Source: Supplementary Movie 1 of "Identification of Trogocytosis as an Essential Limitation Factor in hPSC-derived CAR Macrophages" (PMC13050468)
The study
The authors make macrophages from human iPSCs carrying a chimeric antigen receptor (CAR) against CD5, a T-cell surface protein, with a CD3ζ signalling domain (iCAR-Ms). They test how these cells act on CD5-expressing tumour cells and what limits their killing.

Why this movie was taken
It is part of the live imaging of contacts between iCAR-Ms and tumour cells. Green: iCAR-Ms expressing GFP. Red: CD5-mCherry, a fusion protein expressed in K562 leukaemia cells, which do not make CD5 themselves. The colours appear over a grey transmitted-light-like image, in one panel. Cells were plated on coverslips at a 1:1 ratio, at 37 °C, and imaged on a confocal microscope (Leica SP8-STED) every 30-60 s; the exact interval and total duration for this file are not given and no clock is printed. Scale bar 10 µm. A grey arrow is drawn in the frames; the paper does not say what it marks.

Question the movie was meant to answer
When an iCAR-M and a tumour cell are in contact, what happens to the CD5-mCherry signal and to each of the two cells over time?

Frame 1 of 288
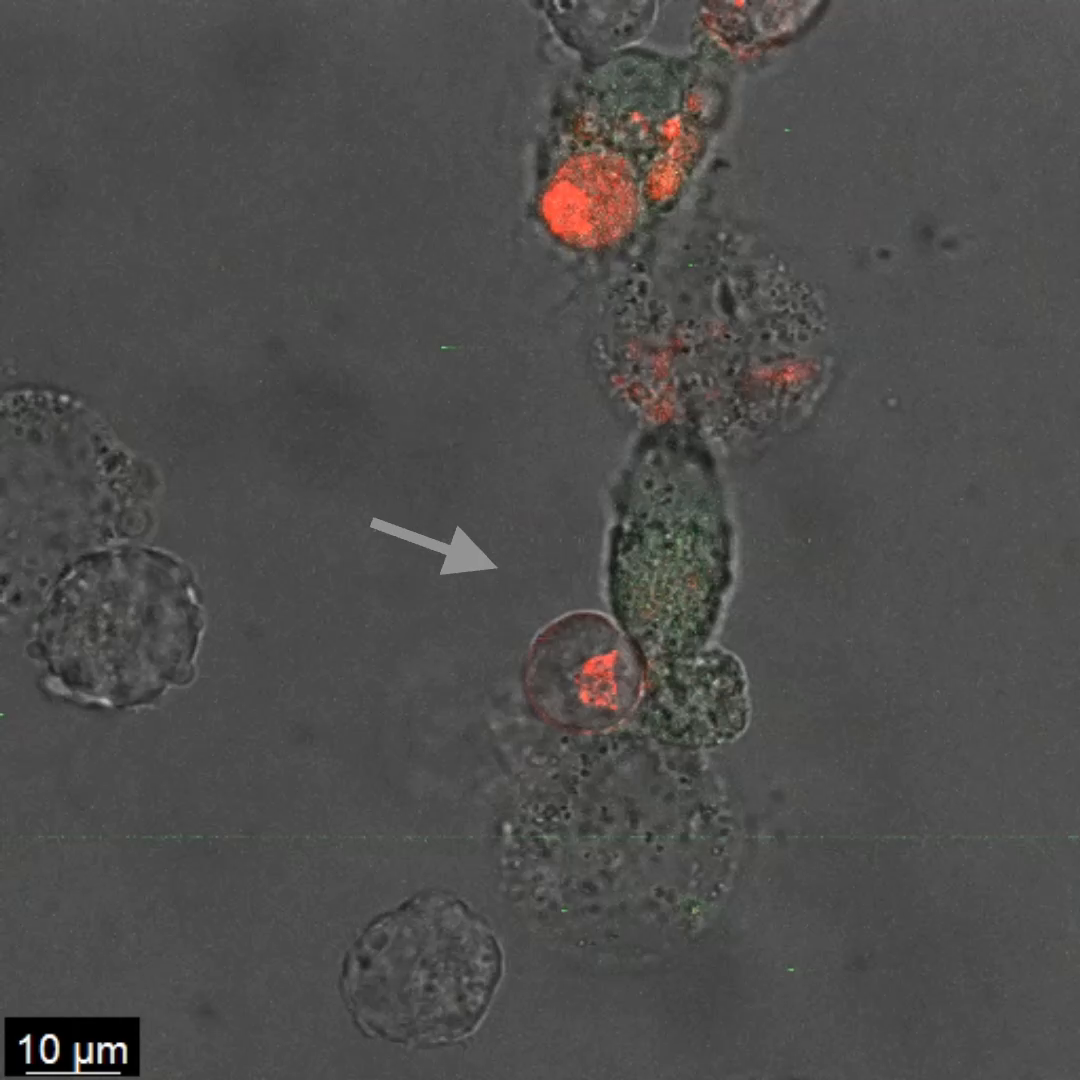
The system pairs a phagocyte with its prey. The iCAR-Ms (GFP) carry a receptor that binds CD5; in other macrophages a CD3ζ tail triggers engulfment, probably through Syk (PMC6008046). K562 cells display CD5-mCherry as the target antigen. A bound macrophage could swallow the whole tumour cell (phagocytosis) or nibble off membrane and antigen (trogocytosis), which might leave a living target with less CD5 to recognise. The fate of mCherry, together with that of the cell carrying it, can help separate these outcomes.

Near the arrow, an elongated GFP-positive iCAR-M already touches a round, smooth, apparently intact K562 cell about 13 µm across. That target carries CD5-mCherry as a thin rim at its plasma membrane and as a bright internal cluster, probably Golgi or endosomal. Small mCherry puncta also line about 3 µm of the contact, at or just beyond the target's rim on the macrophage side, so antigen may already be clustered, pinched or nibbled there. A second, weakly GFP-positive body also touches the target, either another macrophage or a lobe of the same one. Faint mCherry specks within the iCAR-M suggest earlier uptake. Further up the chain, a GFP-positive cell seems to hold a rounded mCherry-filled body about 10 µm wide plus smaller fragments, consistent with engulfed prey, although one optical plane cannot exclude overlap. A flat, vesicle-rich neighbour, probably a macrophage with little GFP, also contains mCherry patches. Contact and uptake thus probably began before filming.

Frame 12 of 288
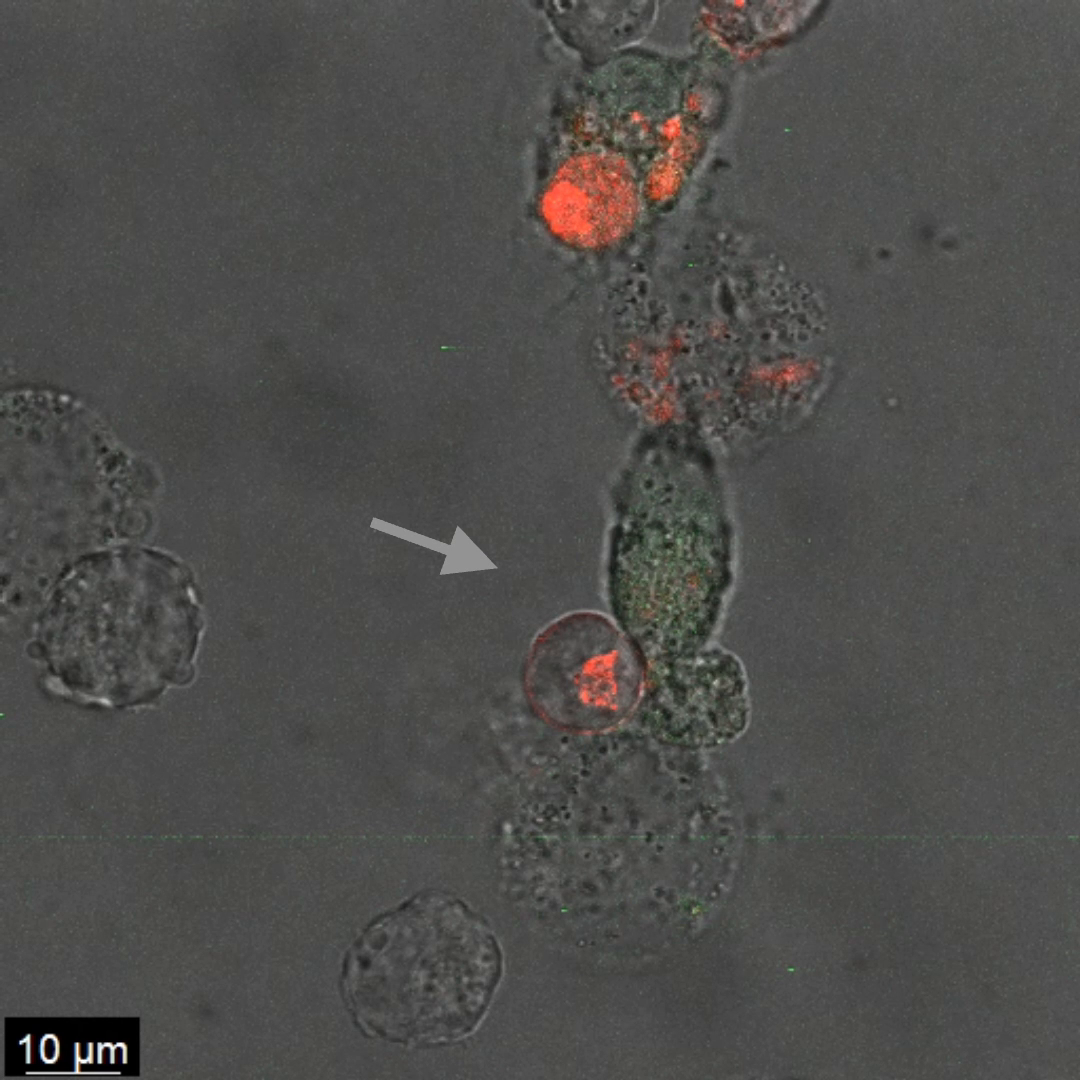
The contact between the iCAR-M and the K562 cell shows no progress over this interval. The target stays round and smooth, with its CD5-mCherry rim and internal cluster unchanged. The macrophage extends no cup around it, and the faint mCherry specks inside the macrophage neither move nor multiply. The mCherry-filled bodies further up the chain are unchanged too.

This stillness should not be read as a stalled synapse or arrested engulfment. Even the fine vesicles of the neighbouring cells hold their positions, whereas living macrophages normally shuffle such organelles within a minute. Isolated noise specks also recur in the same places, so these frames are probably one acquired image repeated, and little or no real time may have passed. Phagocytosis and trogocytosis therefore both remain open for this pair.

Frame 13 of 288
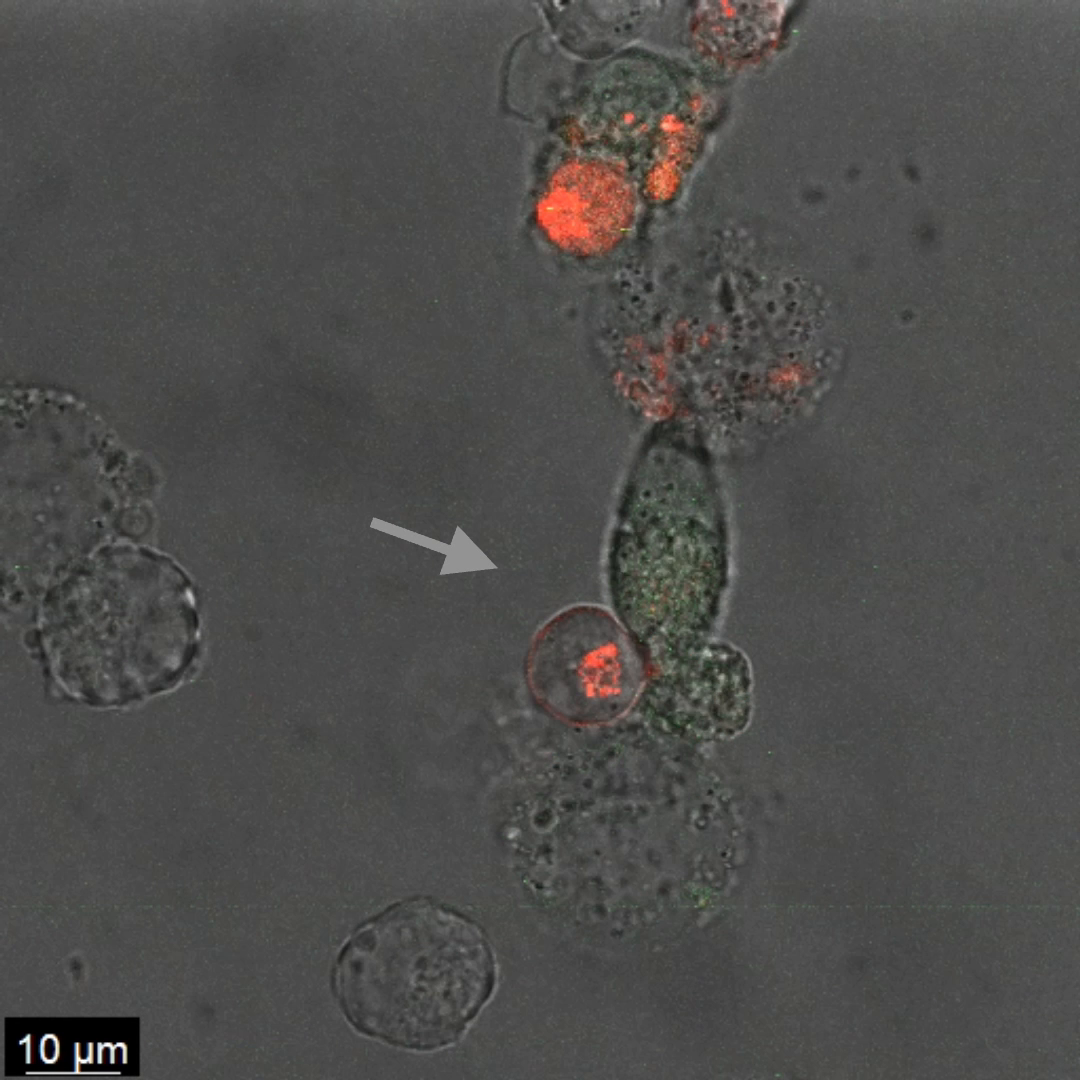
The cells have now advanced by a real time step, confirming that the earlier stillness came from a repeated image. The K562 cell's contact-site CD5-mCherry, scattered as small puncta in the first image, is now gathered into a single focus where its membrane meets the GFP-positive cells. The focus points outward like a short nub, while the rest of the rim stays thin and the cell stays round. CAR binding could be clustering CD5 here, or the macrophage could be pulling on a pinch of membrane, as in early trogocytosis. A tilted membrane fold would look similar, and no mCherry has visibly separated from the target. No phagocytic cup surrounds the target.

The iCAR-M tapers smoothly at its far end, and its granular cytoplasm now seems to run into the smaller GFP-positive body, favouring a lobe of the same cell. In the flat neighbour, vesicles and mCherry patches have shifted, probably by organelle transport. Beside the prey-laden macrophage at the top of the chain, a clear, thin-walled protrusion has appeared, probably a bleb or ruffle, though its parent cell is uncertain.

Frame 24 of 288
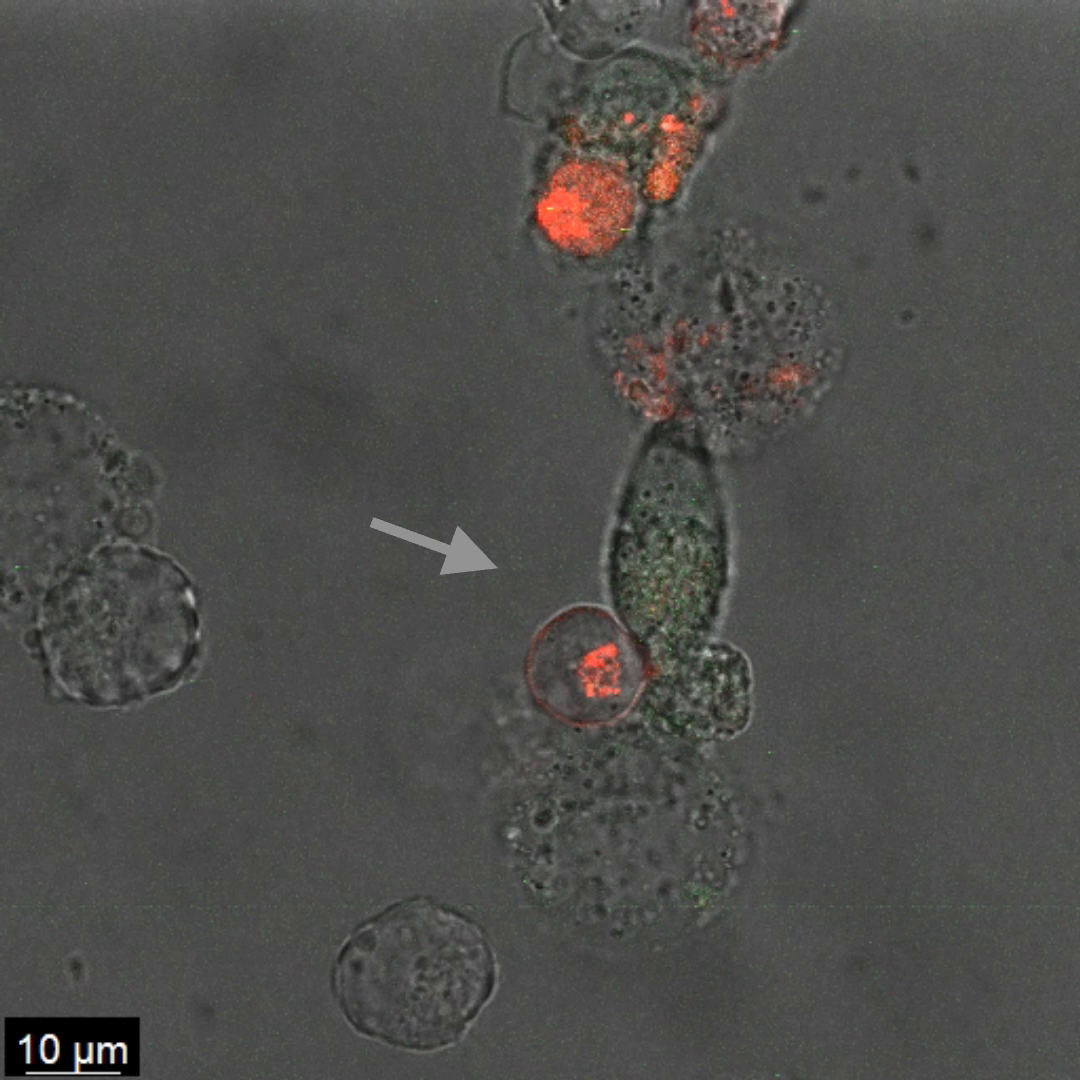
The cells show no biological change over this interval. The K562 cell keeps its round outline, its thin CD5-mCherry rim and the small focus pointing toward the GFP-positive cells. The vesicles and mCherry patches of the flat neighbour also hold their exact positions. As in the first stretch, this is probably one acquired image repeated, so the unchanged focus does not show that the CD5 cluster or membrane pinch is stable. CD5-mCherry at the contact has been seen in both real images, but as a single nub it still rests on one.

Two holds of about twelve frames suggest that the film contains roughly 24 real time points. At the stated 30-60 s spacing, that would cover perhaps 12-24 minutes, long enough for engulfment or nibbling to proceed in many macrophages. The next real image should help show whether the focus grows, retracts or passes into the iCAR-M.

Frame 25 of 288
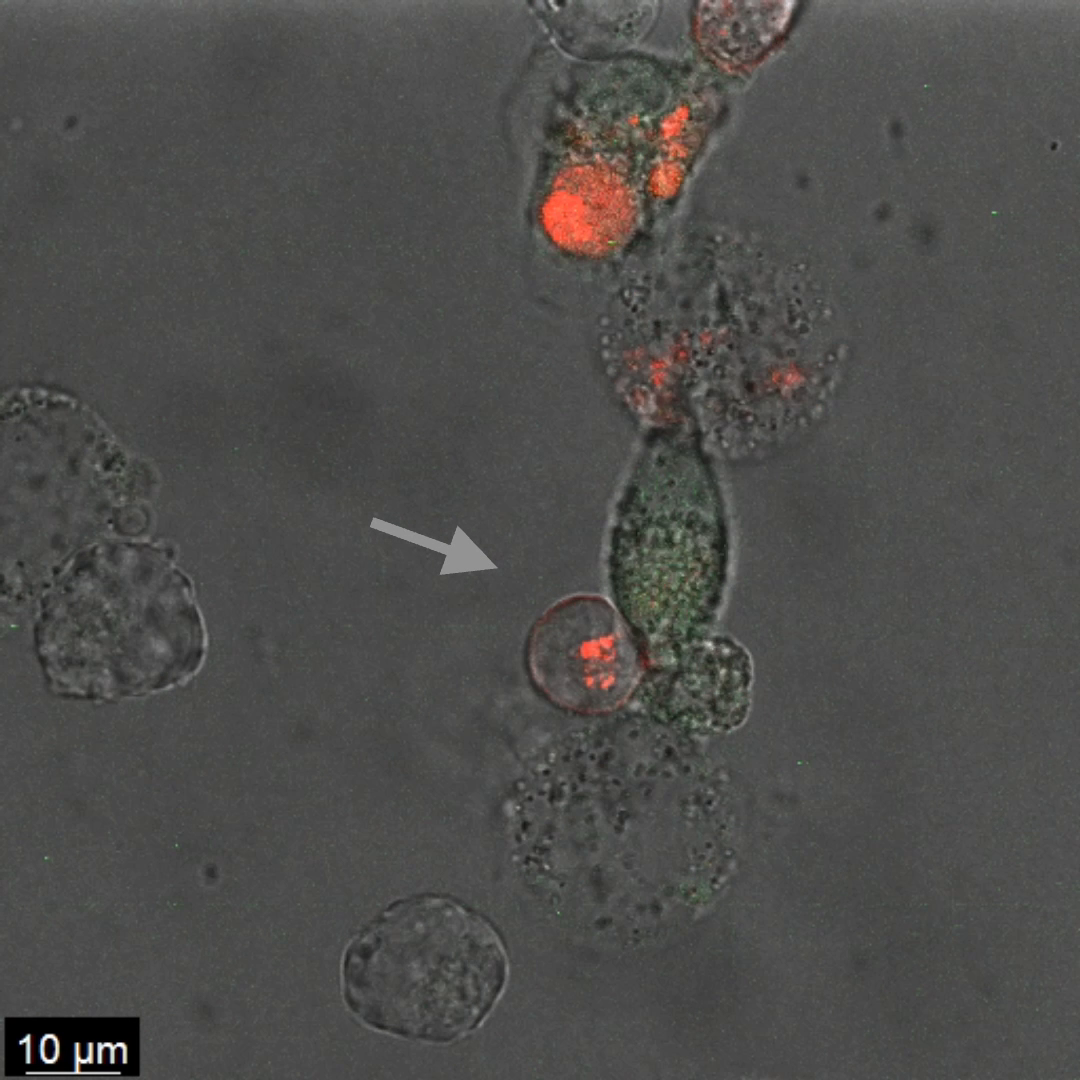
The K562 cell stays tethered to the GFP-positive cells at its CD5-mCherry focus. In this second independent view of the focus, the target has shifted by about 1 µm along the iCAR-M, yet the focus still sits at the junction, now as a short point of membrane reaching between the two GFP-positive parts. This persistence favours real adhesion, probably CAR-bound CD5 on a pulled membrane pinch, over a passing fold. It does not yet show trogocytosis, because no mCherry has clearly detached and the specks in the iCAR-M show no clear gain.

The target's internal mCherry cluster now appears as two clumps, probably because compartments moved or the cell rolled through the optical plane. Its smooth outline and intact rim give no sign of lysis or engulfment.

The prey-laden macrophage keeps its large mCherry body. Since mCherry is known to tolerate acid and proteases, lasting signal would not rule out digestion. The clear protrusion beside it has faded, so it has retracted or left focus.

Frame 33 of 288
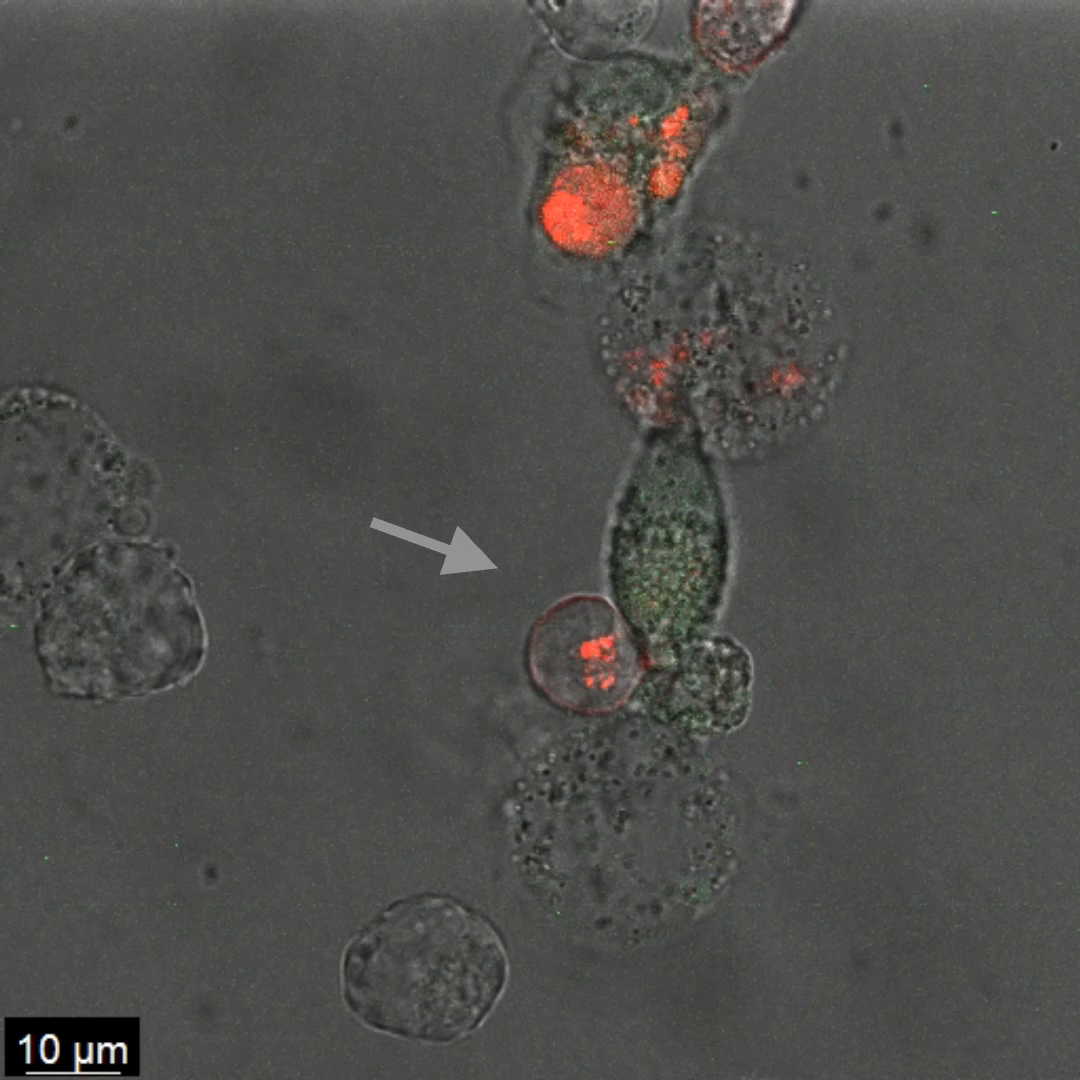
The cells show no biological change over this interval. The K562 cell keeps its round outline, its CD5-mCherry rim and its pointed focus between the two GFP-positive parts. Its two internal clumps, the flat neighbour's vesicles and the prey-laden macrophage's mCherry bodies also hold their exact positions. This is most likely the third acquired image being repeated, as in the two earlier holds, so it adds no evidence that the tether is stable or that transfer has stalled.

The condensed focus therefore still rests on two independent views, and contact-site CD5-mCherry on three, because scattered puncta were already there in the first image. They support adhesion at the contact, probably through CAR-bound CD5, but cannot yet separate a lasting tether from the start of nibbling or engulfment.

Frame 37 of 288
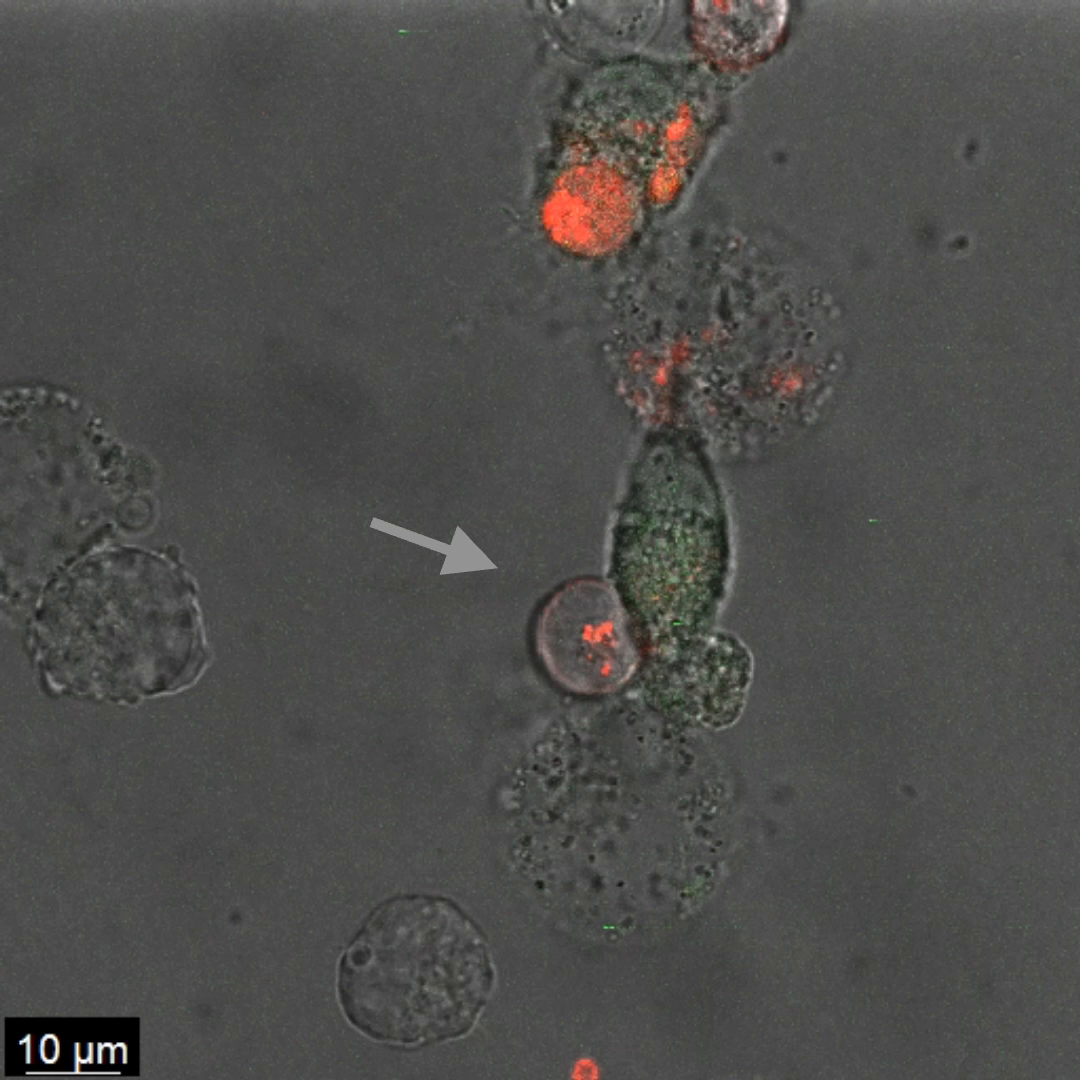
The K562 cell is being drawn closer to the iCAR-M, or is rolling along it. In this fourth independent view, the cell has moved nearly 2 µm up the macrophage's flank and now fits against it along a broader, slightly flattened face. The CD5-mCherry focus has moved less and remains at the junction between the two GFP-positive parts, as if that patch were anchored while the target pivots around it. CAR-bound CD5 coupled to macrophage actin could produce this, although passive rolling could too.

The focus looks shorter and more diffuse, but the target's darker edge suggests a slightly different focal plane, so this cannot be read as membrane transfer. Orange specks within the iCAR-M show no clear gain. The target's lower internal mCherry clump is smaller, probably from organelle movement or rotation out of plane. Its rim remains continuous, with no enclosing cup or sign of lysis, so adhesion is better supported than either engulfment or trogocytosis.

